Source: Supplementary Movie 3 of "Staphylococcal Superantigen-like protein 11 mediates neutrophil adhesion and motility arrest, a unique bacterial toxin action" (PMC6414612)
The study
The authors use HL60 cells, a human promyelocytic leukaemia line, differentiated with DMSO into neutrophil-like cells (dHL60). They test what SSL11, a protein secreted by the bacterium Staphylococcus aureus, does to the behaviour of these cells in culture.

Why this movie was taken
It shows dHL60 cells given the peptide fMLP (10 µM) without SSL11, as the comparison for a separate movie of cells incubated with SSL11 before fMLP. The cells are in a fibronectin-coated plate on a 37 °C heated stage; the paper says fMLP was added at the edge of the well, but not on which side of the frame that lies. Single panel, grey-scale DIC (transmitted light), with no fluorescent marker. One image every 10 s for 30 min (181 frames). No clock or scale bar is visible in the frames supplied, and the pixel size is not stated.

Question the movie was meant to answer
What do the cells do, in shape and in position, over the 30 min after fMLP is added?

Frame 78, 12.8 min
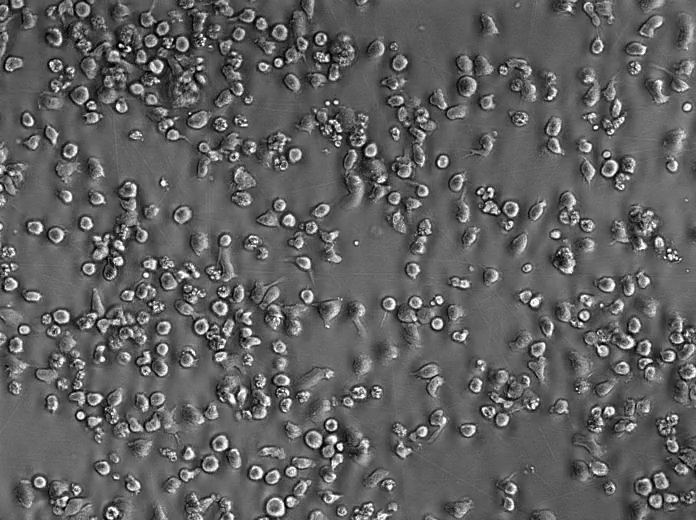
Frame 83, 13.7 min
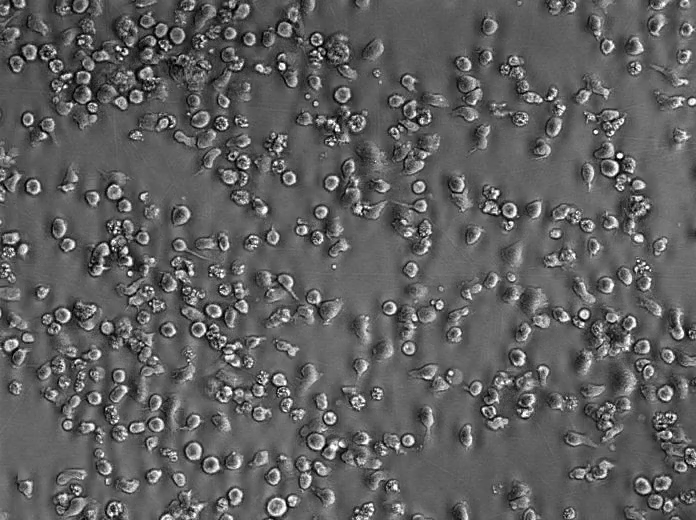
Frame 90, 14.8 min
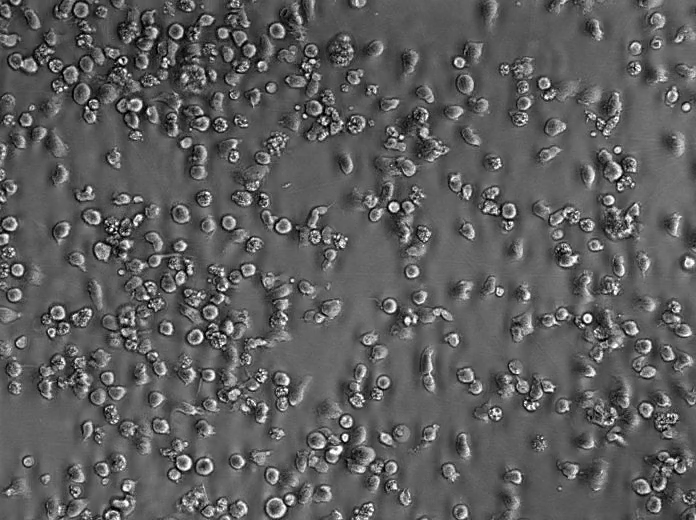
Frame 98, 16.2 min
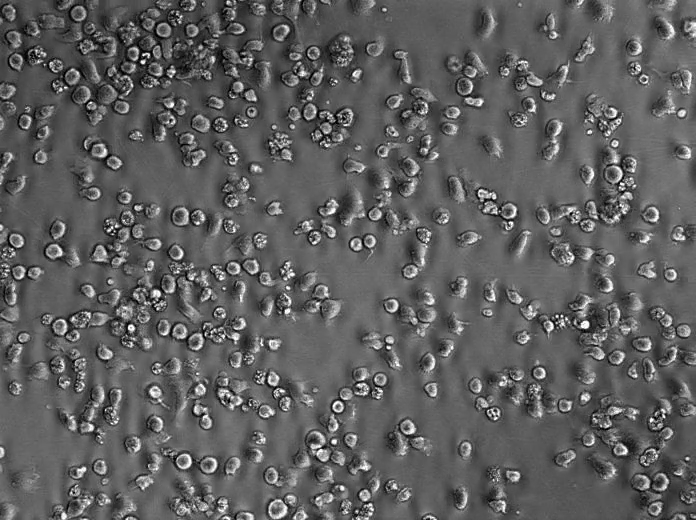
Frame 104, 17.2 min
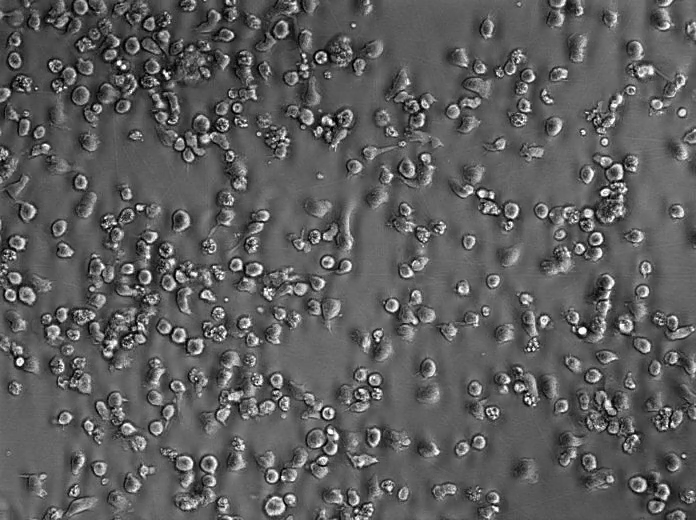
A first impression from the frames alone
A loose cluster of refractile beads, probably cell fragments, seems to glide at near-constant velocity through a crowded clump without being caught. Between 12.8 and 18.8 min a bead cluster can be matched from sheet to sheet on an almost straight course toward the lower left. By my rough reading it covers about 15 ordinary cell diameters in 6 min. Each intermediate position (13.7, 15.3, 16.2, 17.0, 18.0, 18.5 min) falls close to uniform motion, even where it passes the bright body and granular cells of the mid-right clump. Crawling cells here stop and start, and other granular clusters are arrested by clumps, so steady passage suggests fragments carried by flow above or over the cells. It could serve as a built-in flow tracer that lets drift be subtracted from cell tracks, which the notes never did. The match is least certain around 14.5-14.8 min, where the beads lie against a cell.

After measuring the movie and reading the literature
Beaded debris drifts; so do unstimulated cells
A loose cluster of bright beads, probably cell debris, crosses the field with pauses rather than at constant speed, in the same direction as nearly all other fast-moving objects in this movie and in the movie without fMLP, so it is most likely carried by a passive drift that also moves loosely attached cells.

The first reader's claim of near-constant velocity fails. The cluster is real and its route is as described or longer, but it stops and starts. I followed it from the right edge at frame 73 to the lower edge near frame 155. Its beads shuffle but stay together; only at frames 94-96, against the bright body, is identity inferred. Over frames 78-114 it covers 243 px net, straightness 0.86, in steps of 7.7 +/- 3.8 px that range from 1.3 to 16.5. It is nearly still for about 40 s at the clump (frames 96-100) and slows to 2.7 px/frame after 136. Sparse sampling smoothed this away. It is held and released, not untouched.

That something passive carries it is well supported. A second, spiky bead ball crosses bare substrate at the same time at 7.2 px/frame and 141 degrees, against 7.8 and 138 for the cluster; all four debris-like objects I examined by hand go down-left, though I chose them by eye. The test that this needed was an unbiased count. Taking one track per object per 14-frame window, 97 of 105 windows faster than 3 px/frame in this movie go within 45 degrees of down-left, and so do 422 of 437 in Movie 1, which has no fMLP. Movie 2 gives 45 of 48 and Movie 4 only 4 of 4. Time reversal flips the bias in Movies 1-3, weakly in Movie 4, and random frame pairs remove it. The stage does not move.

Evidence the other way: including slow movers, only 230 of 401 windows in Movie 3 share the direction, as expected if many cells crawl by themselves, and strict speck tracking found 8 tracks with no common direction. I therefore claim a shared drift of fast, shape-keeping objects, not a mapped uniform flow. A crawling granular cell fits the stop-go motion and is not strictly excluded.

Seen: direction, speed, pauses, and the match without fMLP. Untested: that the beads are dead-cell fragments, and whether flow or tilt moves them. Beaded leukocyte debris itself is known.

The passages read in the source paper mention neither debris nor drift correction. Fig 2 control tracks lean lower-left, strongly in 2C, without a plotted no-fMLP set; Fig S5 states unstimulated cells adhere minimally. Some published displacement may thus be passive; how much is unmeasured. A single sticking cluster is a poor flow meter. As biology this is ordinary; as an assay caution it is useful.

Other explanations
(a) A living granular or vacuolated cell crawling toward fMLP, about 10%. For: stop-go motion, cell contacts, the beads stay together, the fMLP label lies at the bottom of Fig 2A. Against: no body or lamella resolved between beads; other debris moves alike; 422 of 437 fast object-windows without fMLP go the same way.
(b) Carried by motile cells, about 5% as main cause, plausible as a brief modifier. For: contacts at 86-91 and 102-104. Against: moves as fast alone at 116-122.
(c) Several clusters joined, under 5%. For: ambiguous frames 94-96. Against: continuous pattern in the other inspected frames.
(d) Stage drift: excluded, registration shift about 0.
(e) Carriage freely above the cells (the reader's version), about 15% within the passive reading. For: passes the clump. Against: stays in focus with attached cells and stalls at contacts.

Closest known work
Nearest opened: PMC6414612 (source, keyword reading, Fig 2, supplement): same movies and a lower-left track plot; no drift control in the passages read. What is left as new is only the measurement that fast objects drift the same way without fMLP.
PMC4490561 (opened by keyword): DIC time-lapse of apoptotic THP-1 cells making beads-on-a-string that shear into apoptotic bodies. Same: beaded leukocyte debris. Different: formation, not transport; death untested here.
PMC3526591 (opened by keyword): collagen chemotaxis assay; the returned passage mentions convection disturbing gradients in vivo, nothing on debris as tracer.
PMC2858025 (abstract only): manual tracking of chosen cells mis-states migration rates.
PMC11355451 (abstract only): aligns stage drift, which would not remove drift of loose objects over a still substrate.

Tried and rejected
Constant velocity: rejected. Stage drift: none. Speck detectors: first found no straight movers; loose version recovered specks I could see but links were mostly jitter; strict version gave 8 tracks in Movie 3 without a common direction and 3 in Movie 1, null 0, so specks do not establish a uniform flow. Block matching repeats objects, so its standard errors are too small; I therefore recounted with one track per object per 14-frame window, but the same object can recur in later windows, so counts are not independent cells. Template tracking favours objects that keep their shape, hence under-samples crawling, shape-changing cells.

